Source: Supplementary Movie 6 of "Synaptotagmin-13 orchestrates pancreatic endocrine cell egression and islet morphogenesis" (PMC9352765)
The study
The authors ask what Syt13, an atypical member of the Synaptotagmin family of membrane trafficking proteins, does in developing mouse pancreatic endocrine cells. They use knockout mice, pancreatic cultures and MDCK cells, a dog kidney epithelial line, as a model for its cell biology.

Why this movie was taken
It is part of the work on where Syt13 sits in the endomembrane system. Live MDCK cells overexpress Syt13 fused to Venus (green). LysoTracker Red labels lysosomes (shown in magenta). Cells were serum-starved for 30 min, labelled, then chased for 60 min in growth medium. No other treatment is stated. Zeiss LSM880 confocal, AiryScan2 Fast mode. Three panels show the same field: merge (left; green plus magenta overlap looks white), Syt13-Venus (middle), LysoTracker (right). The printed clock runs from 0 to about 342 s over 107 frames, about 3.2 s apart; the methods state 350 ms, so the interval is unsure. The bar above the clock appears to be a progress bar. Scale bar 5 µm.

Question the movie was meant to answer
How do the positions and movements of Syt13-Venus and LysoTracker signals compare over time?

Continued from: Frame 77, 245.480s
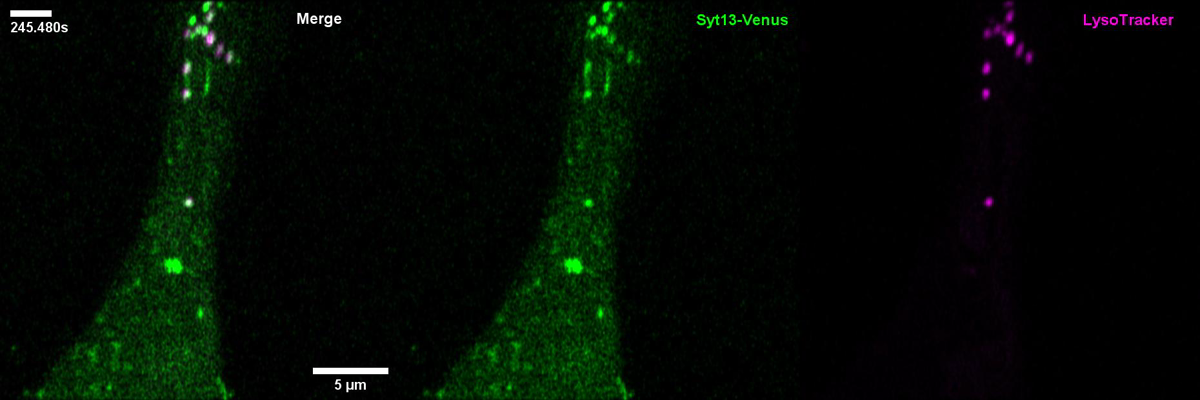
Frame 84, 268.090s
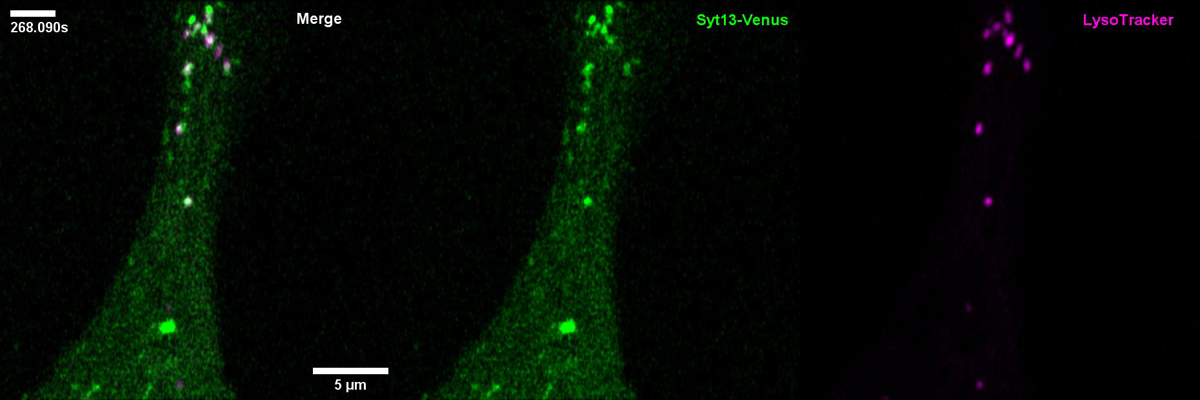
The large Syt13 compartment reverses, which fits opposing motors engaging the same organelle. After holding its place within about 0.5 µm until 265 s, it runs about 4 µm toward the broad region in one 3 s step, roughly 1.3 µm/s by the printed clock. Its acid signal also changes: LysoTracker rises from near the cell's haze to a small but clear spot at the arm-side edge of the body by 258 s, while Syt13 stays bright and the body becomes compact. The spot trails by about 1.3 µm during the run, so it probably travels with the body. A constant fraction of Venus bleed-through explains the rise poorly unless the body sharpened or came into focus, so a weakly acidic lumen or an attached acidic vesicle becomes likelier.

Below the arm cluster, the two acidic organelles separate from about 1.7 to 4 µm. The lower one leaves while the upper stays, and the Syt13 strand between them lengthens, then becomes beaded. So they did not fuse, and a strand pulling them together is unlikely; stretching of a tubule or several carriers remains possible.

Long Syt13 tubules without detectable LysoTracker briefly cross the broad region and its left edge, whereas one Syt13 profile at the far left edge carries weak acid as it moves in and out. The mid-arm organelle rests.

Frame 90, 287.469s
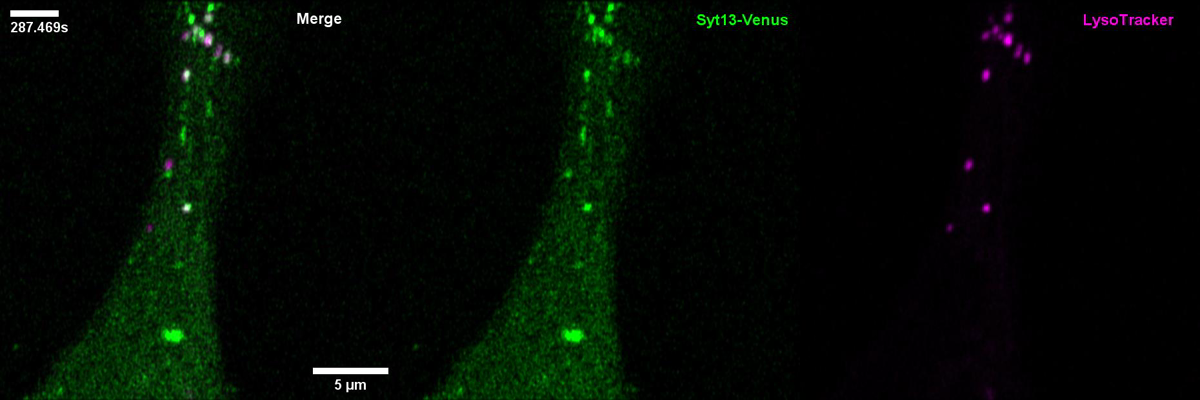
Two kinds of traffic pass through the broad region without merging. A Syt13-poor acidic organelle climbs past the large Syt13 compartment, moving from about 1.5 µm below it to about 1.7 µm above within one 3 s step. It covers roughly 10 µm in 13 s, peaking near 1 µm/s by the printed clock, then stops at the cell's left edge, about 3 µm from the mid-arm organelle. This again suggests that motor transport doesn't need abundant Syt13, and passing so close produced no visible fusion. The large compartment stays within about 1 µm. Its faint LysoTracker signal realigns at rest, then fades into the cell's haze by 287 s while Syt13 stays bright. From 284 s it looks two-lobed, so a turn, change of shape or cluster of vesicles may have moved or spread the weakly acidic part; loss of acidity is not shown.

Below the arm cluster, the lower acidic organelle creeps, then runs about 1.6 µm toward the broad region in the last 3 s, LysoTracker trailing as channel delay predicts. The Syt13 strand is now separate non-acidic profiles, so several carriers, or a tubule that broke up, look likelier than one intact tubule. The cluster stays put.

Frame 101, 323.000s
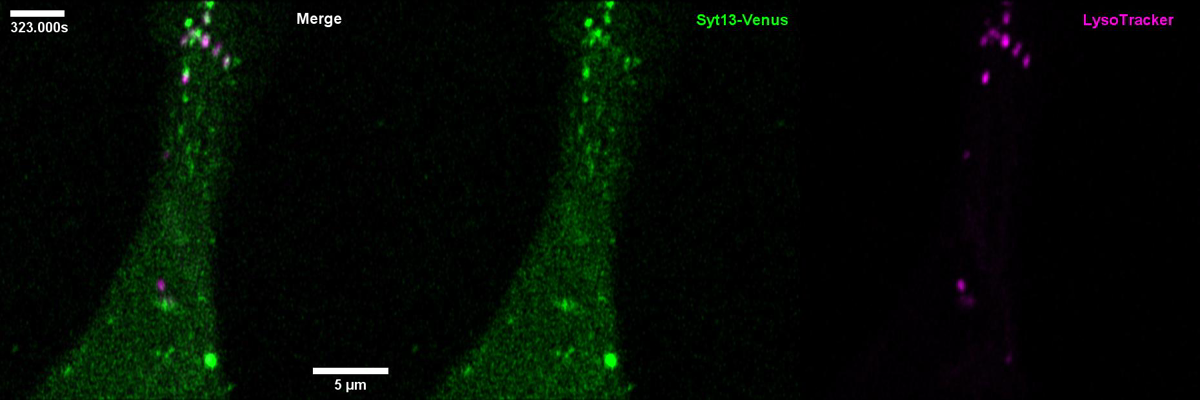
The long-resting mid-arm organelle finally leaves, so its anchorage was only temporary. The Syt13-positive acidic carrier from the arm descends beside it by about 300 s, and the two come within about 1 µm without visible fusion. Between 307 and 310 s the mid-arm organelle starts down, LysoTracker trailing, and covers over 6 µm before resting in the broad region by 316 s. The arm carrier waits at the left edge until about 320 s, then follows. At 323 s the two acidic bodies lie about 1 µm apart; the mid-arm organelle is probably the blurred, dimmer one, and blurred Syt13 prevents a call on contact. The Syt13-poor organelle dips about 2 µm, pauses, then climbs about 6 µm, so neighbours still engage motors independently.

The large Syt13 compartment advances about 2.4 µm, then reverses by about 4 µm in 3 s, roughly 1.2 µm/s. It later leaves view, and a similar body reappears nearby. Its faint LysoTracker trails both ways, which still doesn't separate weak acidity from bleed-through. A second large Syt13 body at the left edge shows clearer LysoTracker by 316 s, making an acidic lumen plausible there. The arm cluster stays put.

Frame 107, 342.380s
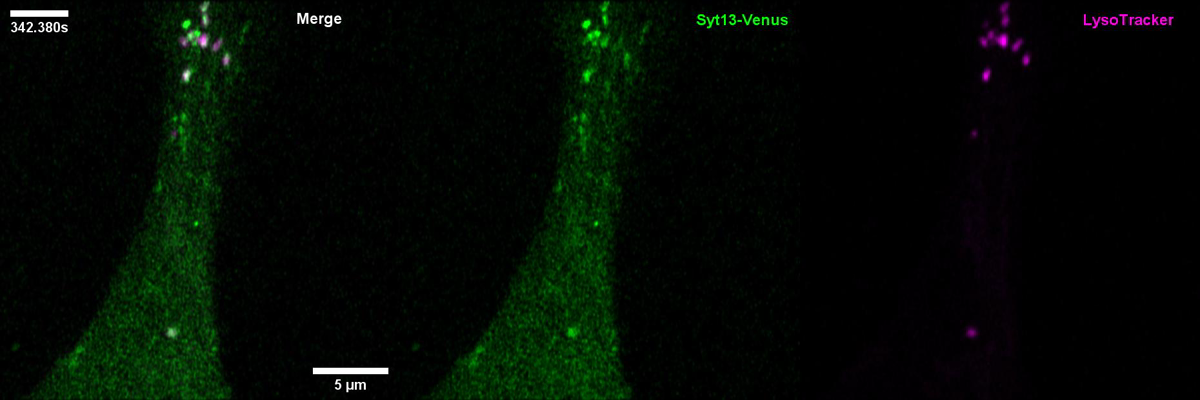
The two acidic organelles in the broad region prove separable: the brighter one, probably the late-arriving arm carrier, overtakes its weaker neighbour by 326 s, moving about 3.3 µm in 3 s (roughly 1 µm/s). Its Syt13 lies about 1 µm ahead, then realigns as it slows. It backs toward the neighbour, then runs over 2 µm away and leaves view after 336 s, so close approach did not produce full fusion. The neighbour, probably the former mid-arm organelle, stays, its two signals overlapping within about 0.3 µm, the strongest evidence that they share an organelle. Both its signals are dimmer than they were in the arm, so focus is a likelier reason than lost acidity.

The large Syt13 body rests until 336 s with faint LysoTracker aligned, then runs off at the field edge, LysoTracker trailing. Weak acidity and bleed-through remain unresolved.

The Syt13-poor organelle climbs only about 1.6 µm, in steps, and a roughly 2.5 µm Syt13 tubule in the arm shows no acid. The arm cluster stays put. Across the movie, Syt13 rides on many acidic organelles with typical motor-like runs, but also occupies less acidic membranes. What Syt13 does there isn't tested.

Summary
Syt13 rides on many acidic late endosomes or lysosomes in this MDCK cell and also occupies less acidic membranes. Carriers pause, run and reverse independently along the narrow arm, often at 0.5–1 µm/s by the printed clock and briefly near 2 µm/s. Such behaviour fits kinesin and dynein on microtubules, though neither was labelled. In the paper's companion movie, Syt13 vesicles in a nocodazole-treated MDCK cell move less between frames than in control or washout cells, which supports microtubule dependence.

Left-edge carriers reverse by 36–45 s. Others leave the arm cluster by 71 s, and one carrier runs nearly 10 µm into the broad region at 84–94 s. Some rejoin the cluster by 139 s, and long two-way trips follow by 184 s. The mid-arm organelle rests for long periods, leaving only after about 307 s, while the cluster persists throughout, suggesting tethering or local trapping. Close encounters, as at 45 and 326 s, end without full fusion.

Short Syt13 tubules without detectable acid recur, and a large Syt13 body moves through the broad region from about 232 s. The movie shows where Syt13 travels, not what it does.

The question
The movie answers this partly. Many Syt13 and LysoTracker signals share positions and paths. They overlap at rest (mid-arm at 245 s, broad region at 342 s) and separate during runs. Syt13 lies ahead toward the arm at 45 s and toward the broad region at 139 s, as expected if LysoTracker is recorded earlier within each frame. Realignment at about 100 s supports co-transport on one organelle.

Overlap is incomplete: Syt13 tubules lack detectable acid, and a Syt13-poor acidic organelle climbs at about 268–281 s. One overexpressing cell, skipped positions between frames, possible bleed-through and the uncertain frame interval limit identity, speed and generality.

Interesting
1. The arm cluster releases and regains carriers (58–139 s) but persists to 342 s; its total LysoTracker signal steps up as carriers arrive at about 126 and 171 s. It could be a tethering site or a microtubule-organised hub. Persistence is clear; the cause is a guess. Label microtubules and ER, then depolymerise microtubules while watching the cluster, or photoactivate its organelles.

2. The large Syt13 body (232–336 s, with an apparent gap near 316–320 s) reverses at over 1 µm/s. Its faint LysoTracker is lost in haze at 239 s, clear by 258 s and lost again at 287 s while Syt13 stays bright, so constant bleed-through is an incomplete explanation, though shape, focus and Syt13 display saturation could contribute. It could be a weakly acidic endosome, a Golgi-derived carrier or a vesicle cluster. Its motion is fairly clear, its identity and acidity are not. Image Syt13-Venus without LysoTracker to measure bleed-through, then add endosome and Golgi markers or use correlative electron microscopy.

3. Non-acidic Syt13 strands appear near acidic organelles, one spanning two of them at 245 s and beaded by 268 s. This could be tubule stretching and fission, or separate carriers; confidence is low. Faster simultaneous two-channel imaging with a membrane marker, then endogenously tagged and Syt13-depleted cells, would test this.

